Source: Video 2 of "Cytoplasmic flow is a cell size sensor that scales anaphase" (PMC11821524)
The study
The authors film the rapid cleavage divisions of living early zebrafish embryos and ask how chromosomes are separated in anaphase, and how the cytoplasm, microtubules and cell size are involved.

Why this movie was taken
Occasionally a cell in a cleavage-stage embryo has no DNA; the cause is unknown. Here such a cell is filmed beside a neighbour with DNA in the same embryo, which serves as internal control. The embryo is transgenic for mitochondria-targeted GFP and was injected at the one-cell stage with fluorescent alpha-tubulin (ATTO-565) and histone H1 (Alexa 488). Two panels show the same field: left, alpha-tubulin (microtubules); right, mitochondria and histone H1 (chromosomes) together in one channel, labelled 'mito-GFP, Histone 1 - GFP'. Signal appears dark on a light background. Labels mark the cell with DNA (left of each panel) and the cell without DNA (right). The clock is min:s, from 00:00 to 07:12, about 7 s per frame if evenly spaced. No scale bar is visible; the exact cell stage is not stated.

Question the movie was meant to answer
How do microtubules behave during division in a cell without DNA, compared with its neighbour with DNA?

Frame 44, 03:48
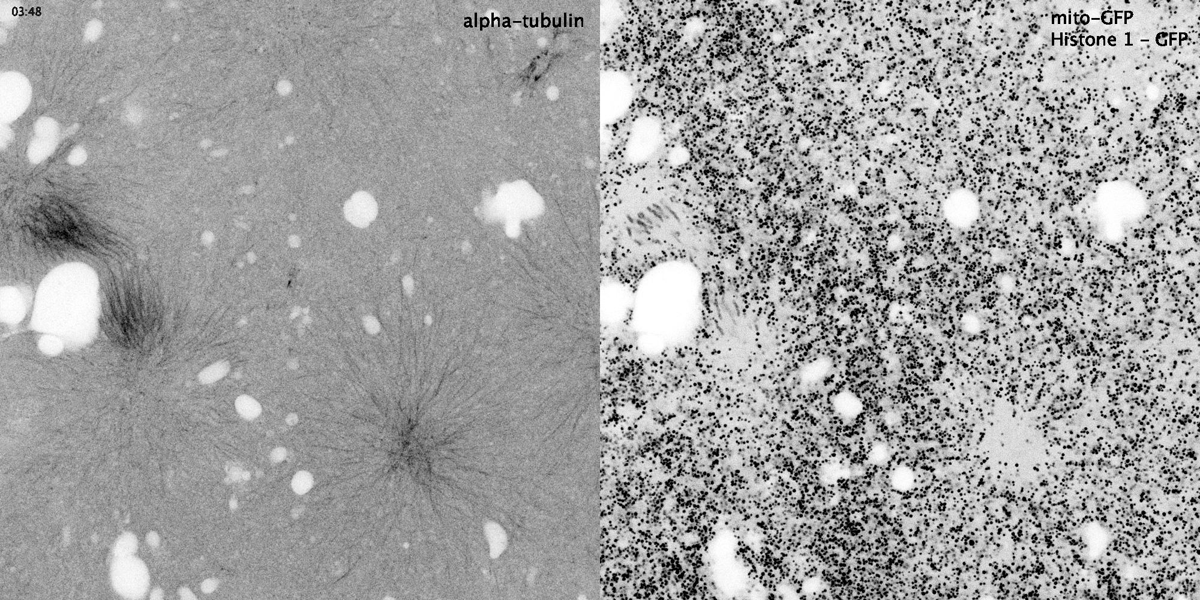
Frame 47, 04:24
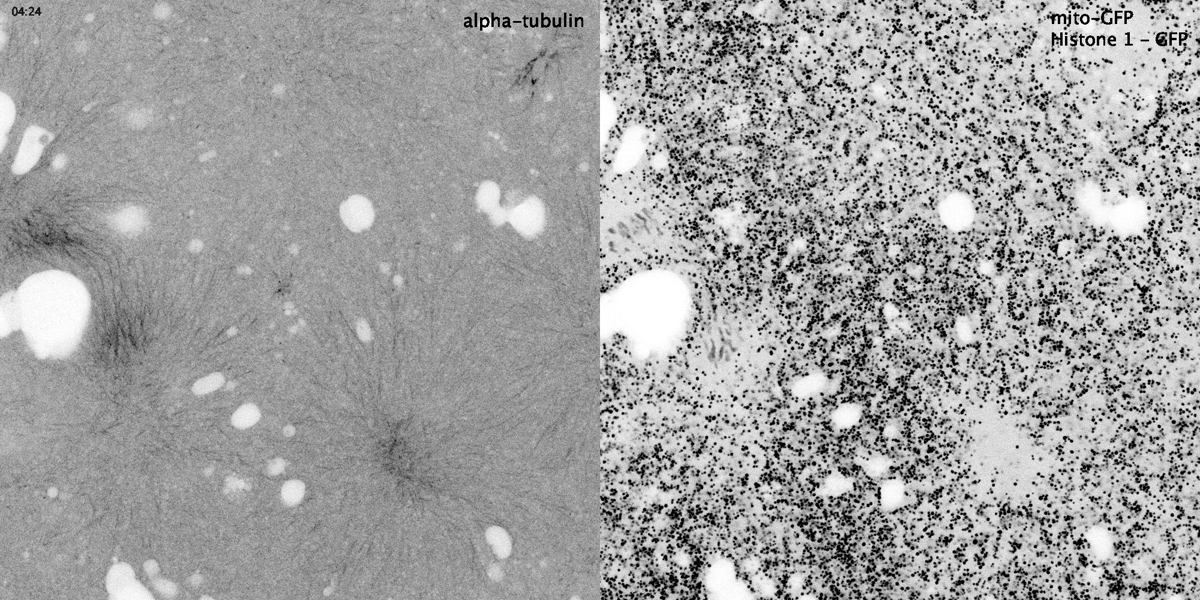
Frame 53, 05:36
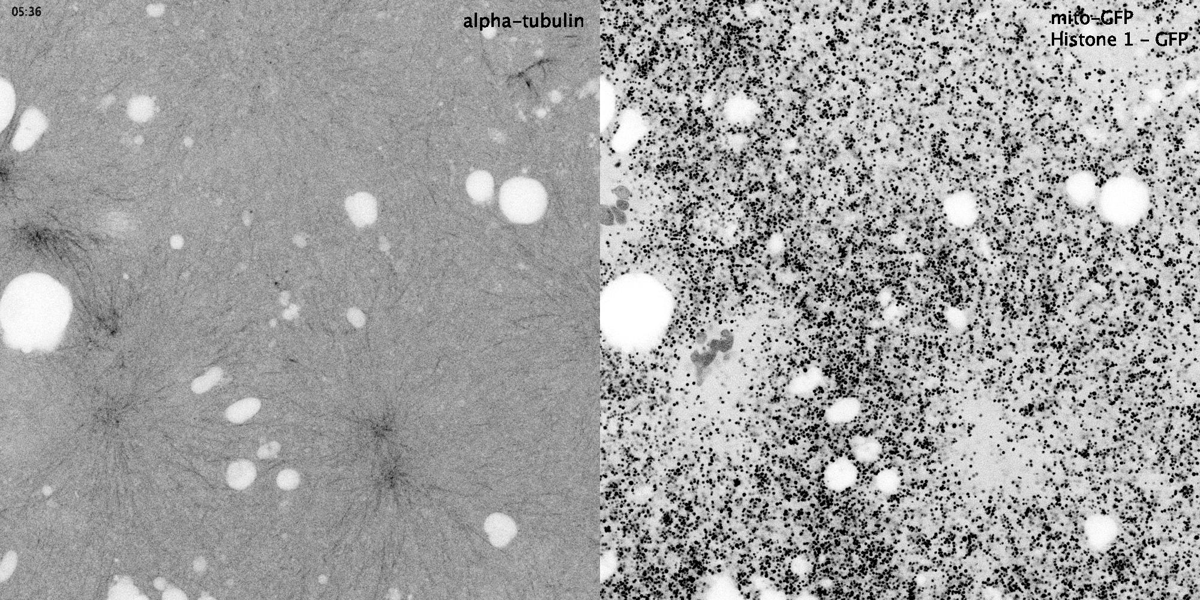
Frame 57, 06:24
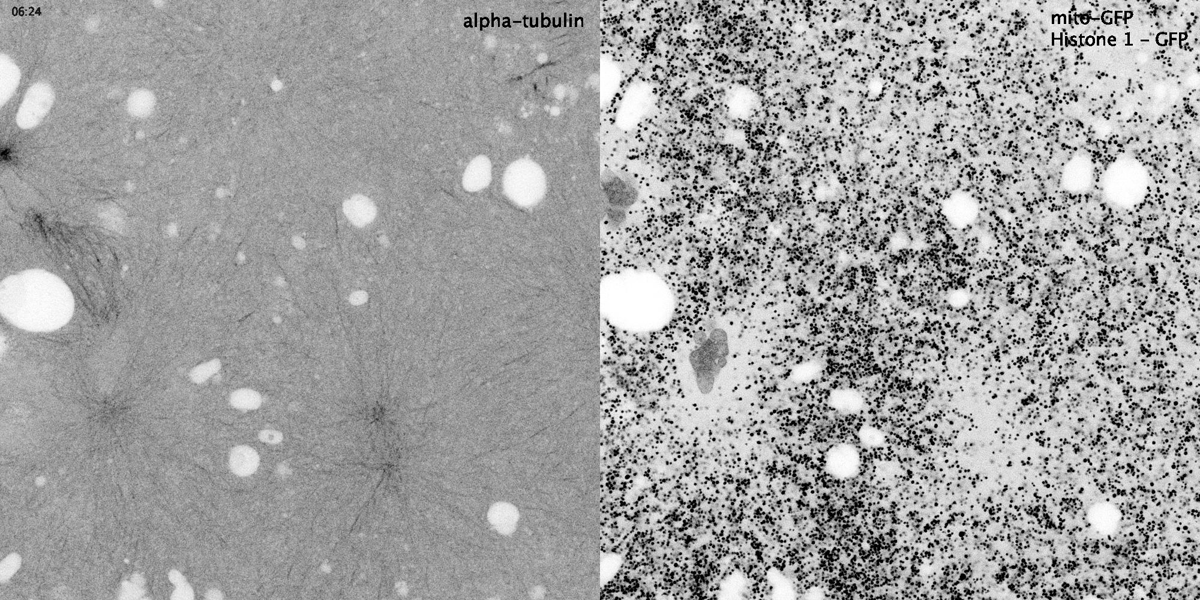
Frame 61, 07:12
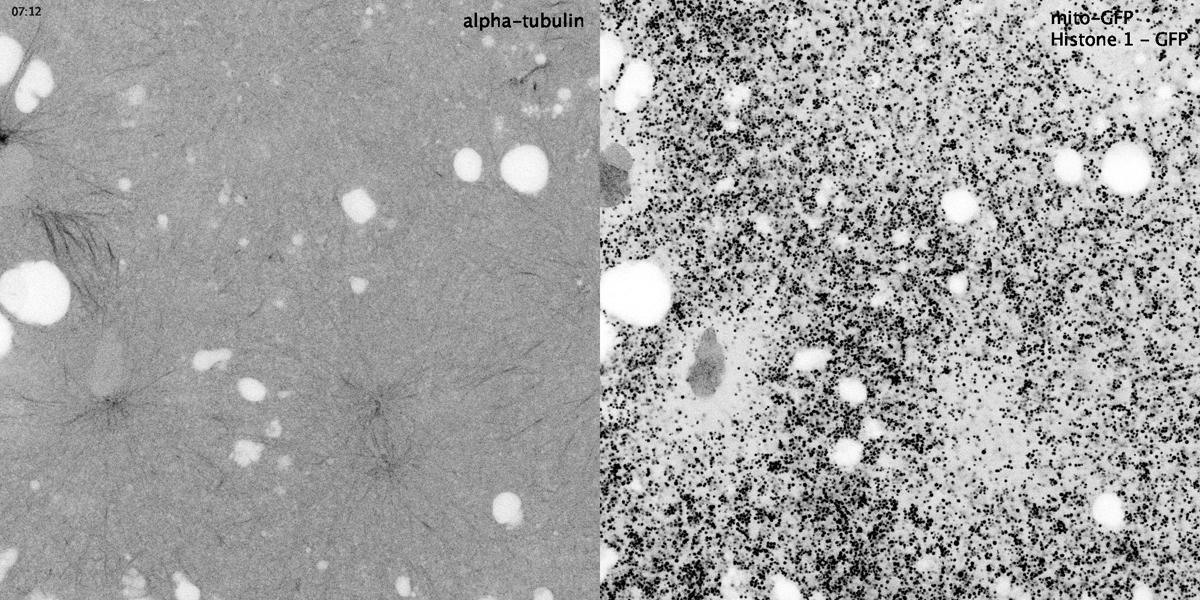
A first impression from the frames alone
The DNA-free centrosome resolves into two well-spaced foci while the neighbour's centrosome still looks single. Seen: the DNA-free aster centre stretches at 04:24, shows two foci by about 04:36–04:48, and the foci move apart until about 06:24, then hold. Each has its own radiating microtubules. The neighbour's centrosome, radial and well focused by 05:36, stays one compact focus to 07:12. Established: centrosomes normally duplicate and separate in each rapid cleavage cycle, and separation can proceed without chromosomes in other embryos. Inference: the early or wider split may mean that attachment to a nucleus restrains separation, that the DNA-free cell runs ahead, or that chromatin normally delays disengagement.

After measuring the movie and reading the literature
Centrosome without nucleus splits on an ordinary schedule
In one zebrafish embryo cell that has no DNA, the centre of the one aster fully in view splits into two foci about 11 micrometres apart while the one scorable centrosome of its neighbour looks single; the split is expected from fish embryo biology, and one optical slice cannot show whether the difference between the cells is real.

What cannot be decided comes first. The claim that the two cells differ needs a centriole marker, z-stacks and more cell pairs; none is available, and it rests on 1 DNA-free aster against 1 neighbour centrosome in a single slice. 

Seen. A cleavage cell must double its centrosome every cycle, and here we watch one apparently do so without chromosomes. The DNA-free aster has one strong tubulin centre from 02:36 to 03:36. Its centre then loosens; two peaks appear at 04:00, rejoin by 04:24, and from 04:36 stay apart with the signal between them falling towards background. Spacing rises, noisily, from about 7 to about 11 um, mostly by 06:24 (the last four frames are approximate because one peak lies on the border of my search box). Each focus carries its own microtubules. The labelled plane change is at 02:12, well before the stable split, though unlabelled drift is not excluded. The new axis is roughly perpendicular to the line joining the cell's two asters. 

The neighbour's near centrosome shows one main focus from about 05:12 to 07:12, with unresolved bumps near 05:36 and 06:48-07:00. It was not in the plane earlier, and the far one is cut by the image edge. A sister above or below would be missed. 

Cause is untested. Restraint by the nucleus fits poorly: when the DNA-free pair was nearly 10 um apart (05:48), the neighbour's reforming nucleus ended, in this slice, about 8 um short of its centrosome, and came within 2 um only in the last frame. It could act later or out of plane. A head start of the DNA-free cell is plausible, but the plane change coincides with its aster's expansion and there is no common clock. Fragmentation is not excluded. 

Source and literature. The authors report that DNA-free cells form two asters and divide for at least four cycles and show daughters with asters one cycle later. This implies that poles double; the split and its timing are not described in the text read, and Fig. 2f stops before it. In medaka, the nearest paper opened, centrosomes normally separate in the cytoplasm after segregation, usually perpendicular to the spindle and before the nucleus moves between them, and achromosomal blastomeres still enter mitosis with two. Worm sister centrosomes space apart without a nucleus. 

It repeats in 0 of 2 other movies, neither able to test it: one ends too early, one lacks tubulin. Inference: ordinary centrosome separation, made visible by the absence of a nucleus (about 80%).

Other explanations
1. Attachment to the nucleus holds the pair together (first reader): about 5%. Against: when the DNA-free pair was already 9.6 um apart (05:48), the neighbour's nucleus in this slice ended about 8 um short of its centrosome (5.6 at 06:00, 3.7 at 06:24, under 2 at 07:12). This is an in-slice gap: contact out of plane is not excluded, nor is a late action after docking. Medaka centrosomes are likewise transiently unattached. 
2. The DNA-free cell runs ahead in the cycle: about 30% as a contributor, compatible with the best explanation. Its aster visibly expands from 02:12, but the z change falls at that frame and there is no shared clock. 
3. Chromatin or the Ran gradient delays disengagement or reduces spacing: about 7%. Not excluded, one cell pair. 
4. Fragmentation of one centrosome or pericentriolar material: about 8%. Against: two similar peaks for about 2.5 min, each organising microtubules. For: the loose, multi-peaked centre in frames 44-47. No marker. 
5. Refocus reveals a pair already split: about 8%. Against: the annotated refocus is earlier and a loosened centre precedes the split. For: the peaks double, rejoin and double again in frames 45-48, which focus drift or tilt could also give.

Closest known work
Nearest opened: PMC10834446, medaka. Same - centrosomes normally separate in the cytoplasm after segregation, typically perpendicular to the spindle axis, transiently not attached to the nucleus, and achromosomal blastomeres still enter mitosis with two centrosomes (n>10 there). Differs - species; achromosomal cells made with RanT27N. Left as new: a direct view of the split in one spontaneous DNA-free zebrafish cell beside a normal neighbour, n=1. 
PMC10627822 (opened, passages), enucleated C. elegans: sister centrosomes duplicate and space apart without a nucleus, dynein dependent, about 15.8 um at 10 min; differs - worm, cytokinesis failure, many centrosomes in one cytoplasm. 
PMC10911390 (abstract only), Drosophila asters independent of nuclei: aster spacing, not sister splitting. 
PMC10791920 (abstract only), LINC complex and prophase centrosome positioning in RPE-1 cells: a nuclear role in somatic cells. 
PMC11821524 (source, opened): repeated division of DNA-free cells. 
From memory only, not tested: Wuhr et al. 2010 (the id tried is not in the open collection) and the zebrafish futile cycle mutant.

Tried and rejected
Annotated refocus at the split: it is at frame 36 only; unannotated drift not excluded. Detector false doubling: the same detector gives one dominant peak at z 18-30 in frames 38-43. Second-moment elongation of the neighbour's focus: no trend (about 7 x 7.6 px in a 16 px disc), but dominated by the disc and not validated on the split pair, so not used. Texture around the aster as a cycle clock: confounded by the z change. The dark focus on the midzone side of the neighbour's near nucleus (frames 52-55) as the missing second centrosome: more likely the end of the spindle-remnant bundle it joins, not proved; if it were the sister, the neighbour would be split too. H1 segmentation before frame 54 is contaminated by mitochondria and was not used for gaps. Correction after checking: my first draft called the rise continuous; frames 45-47 and 50-52 are against that.

